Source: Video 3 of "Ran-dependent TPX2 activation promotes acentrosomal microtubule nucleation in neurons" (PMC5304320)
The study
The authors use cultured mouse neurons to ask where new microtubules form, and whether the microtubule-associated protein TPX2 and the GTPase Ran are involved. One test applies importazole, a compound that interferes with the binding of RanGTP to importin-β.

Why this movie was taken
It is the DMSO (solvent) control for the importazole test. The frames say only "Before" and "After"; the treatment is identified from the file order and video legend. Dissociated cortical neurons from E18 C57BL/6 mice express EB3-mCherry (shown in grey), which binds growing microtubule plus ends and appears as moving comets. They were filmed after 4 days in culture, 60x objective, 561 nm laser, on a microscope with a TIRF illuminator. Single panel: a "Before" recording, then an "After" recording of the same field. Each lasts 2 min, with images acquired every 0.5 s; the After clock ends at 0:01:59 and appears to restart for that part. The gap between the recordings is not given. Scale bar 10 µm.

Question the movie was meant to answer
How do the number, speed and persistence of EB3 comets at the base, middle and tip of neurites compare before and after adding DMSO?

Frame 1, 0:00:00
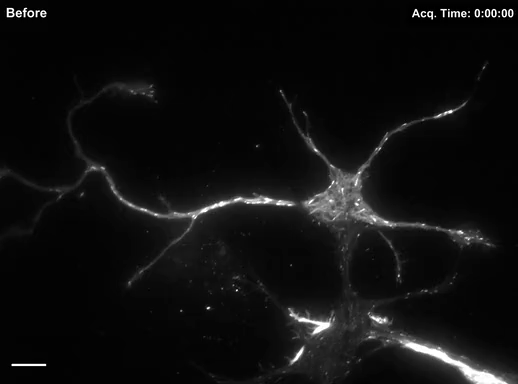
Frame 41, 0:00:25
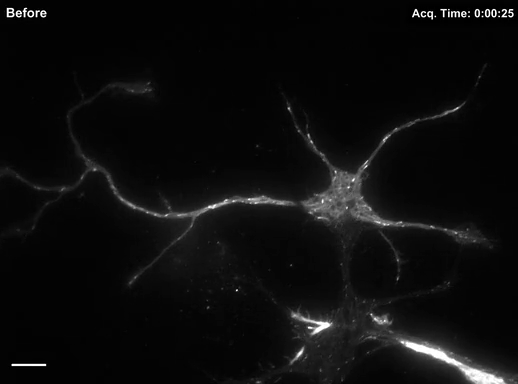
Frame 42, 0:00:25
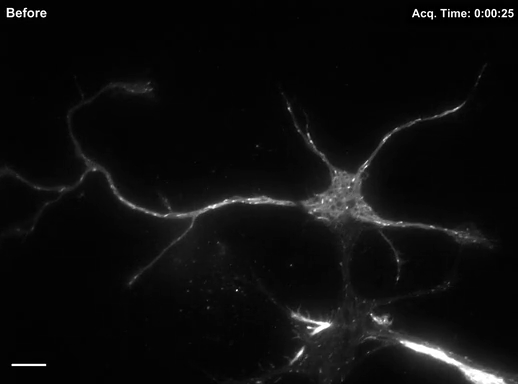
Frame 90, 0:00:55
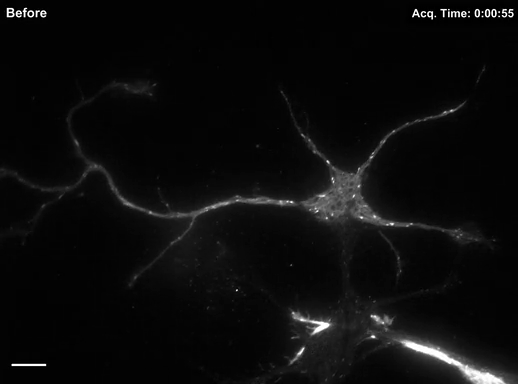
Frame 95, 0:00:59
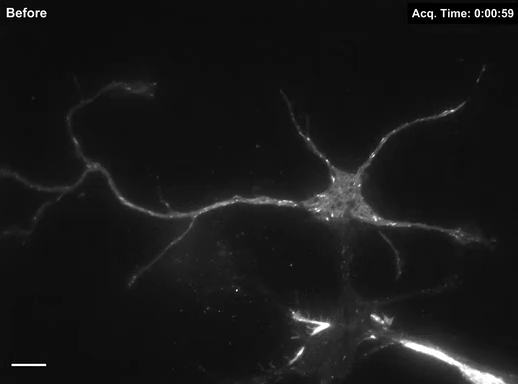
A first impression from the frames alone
A spot outside the cell dims in Before, is bright again at the start of After, and dims again within about 10 s. Seen: the spot is bright at Before 0:00, weaker by 0:06 and nearly lost by 0:13. It is bright again at After 0:00–0:02 in the same place, allowing for the small field shift, and faint by 0:09. A nearby stationary spot stays bright throughout. Inference: a spot with no visible link to the neuron should not be refilled by fresh cytosolic EB3-mCherry, so it may enter a reversible dark state under illumination and recover in the dark; red fluorescent proteins are known to photoswitch. If so, part of the comet fading in each recording, and the sharper comets after the gap, could be photophysics rather than permanent bleaching, solvent or new microtubule growth. A focus change is the main rival, but two similar decays at the two starts fit illumination better.

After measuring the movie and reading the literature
A faded speck beside a neuron brightens again
In one movie, a glowing speck on the glass beside a neuron fades during laser filming, is about as bright again when filming restarts, and fades again; two of six other fading specks nearby also reappear in about the same place, and the cause is untested.

The tests that would settle the cause cannot be run here: raw intensities, a dark pause without DMSO, fixed cells, and a focus record. What follows separates what is seen from what is guessed.

Seen: one speck on the coverslip beside the neuron falls to 13% of its starting signal during Before, restarts at 81% by aperture (104% of its loss by band-pass peak), and falls again. Its position agrees within about 0.4 pixel, or 0.1 micrometre, after the shift between recordings. The time constants differ, 12.8 s and then 5.3 s, so the two fades are not the same curve.

Of seven specks in the bare field that weaken during Before, three return and four do not. Looked at the other way, all three specks present when After begins lie at earlier speck sites within 1.5 pixels, where chance gives about 0.4% each. With a lower threshold it is five of six, then five of seven. Chance landing is therefore unlikely, but return is not a general property of specks. One of the three, at (181,310), matches loosely and brightens in After before fading.

The neighbour described as steady is not: it starts After at a third of its earlier value and climbs back. It may be a hot pixel, so it is no focus control. Another point stays level, against a gain change. Haze over a nearby faint cell falls from 17 to 2 grey levels across the gap, so focus or the cell itself changed, and the target lies at the edge of that cell's footprint.

Inferred: a particle that goes dark under the laser and recovers in the gap, at about 45%, for this speck only. Refilling from a cell and a depth change remain live. Against it, published mCherry dark states recover in about a millisecond and slower loss is treated as irreversible. The speck need not contain mCherry.

For the neuron, fine-scale contrast does rise across the gap in five of five regions of this one cell. That supports the first reader's remark that comets look sharper, and it corrects my earlier draft. The diffuse axon level nevertheless falls, and exchange of mobile EB3 would explain the contrast without any dark state. The cause is untested.

Video 4 has no comparable speck, so there is no replicate. Figure 7, Figure 4, Figure S9 and the text passages found do not mention the effect. Figure 7 shows comet frequency unchanged by DMSO. This is a real, small observation in one compressed movie, mainly useful as a technical caution.

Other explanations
1. Refill or replacement at the same adherent sites by unbleached EB3-mCherry (about 22%). For: the target lies at the lower edge of a faint hazy cell footprint, so 'no visible link to a cell' is not safe; 104% recovery fits refilling. Against: (150,311) and (181,310) have no visible link to a cell.
2. Focus or TIRF-depth change as the main cause (about 20%). For: haze over the nearby faint cell falls 17 -> 2 grey levels across the gap; the 'steady' point drops to a third and climbs back; comet contrast rises in 5 of 5 regions. Against: within After the target falls while (181,310) and the 'steady' point rise and (291,265) is level; target width does not grow as it dims; Methods list Perfect Focus, though not whether it was on.
3. Compression or contrast scaling as the whole cause (about 8%). For: skip blocks, black-level steps. Against: fading spans keyframes after local background subtraction; neighbours change in opposite directions.
4. Chance landing of new debris (about 5%). Against: chance ~0.4% per speck of a match within 1.5 px, assuming uniform landing.

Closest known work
Nearest: PMC13034455 (passages read), dark-state conversion and recovery of mCherry. Same: mCherry goes reversibly dark. Differs: recovery ~0.5-1 ms at kW/cm2, slower decay called irreversible; no restarted time-lapse.
PMC4169462 (passages read): photoswitching of fluorescent proteins can mimic exchange in FRAP. Same: the warning. Differs: no mCherry passage came up; FRAP rather than restarted recordings.
PMC3821618 (passages read): reversible flickering of red proteins including mCherry; cites a reversible drop for mApple. Differs: FCS.
PMC4569084 (not opened, abstract only): bleaching and recovery of retinal autofluorescence. Differs: material.
Left as new: only one speck's minute-scale return in one movie, of unproven nature.

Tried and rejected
My first draft said the axon does not recover. That used diffuse level; the comet-contrast test goes the other way, so the claim is withdrawn. An earlier reading that recovery is unique to the target (median recovery near zero) was revised after two more same-site specks were found. The steady neighbour was rejected as focus control. A gain change is not supported. Video 4 was rejected as a replicate because its points are comets or neurite.

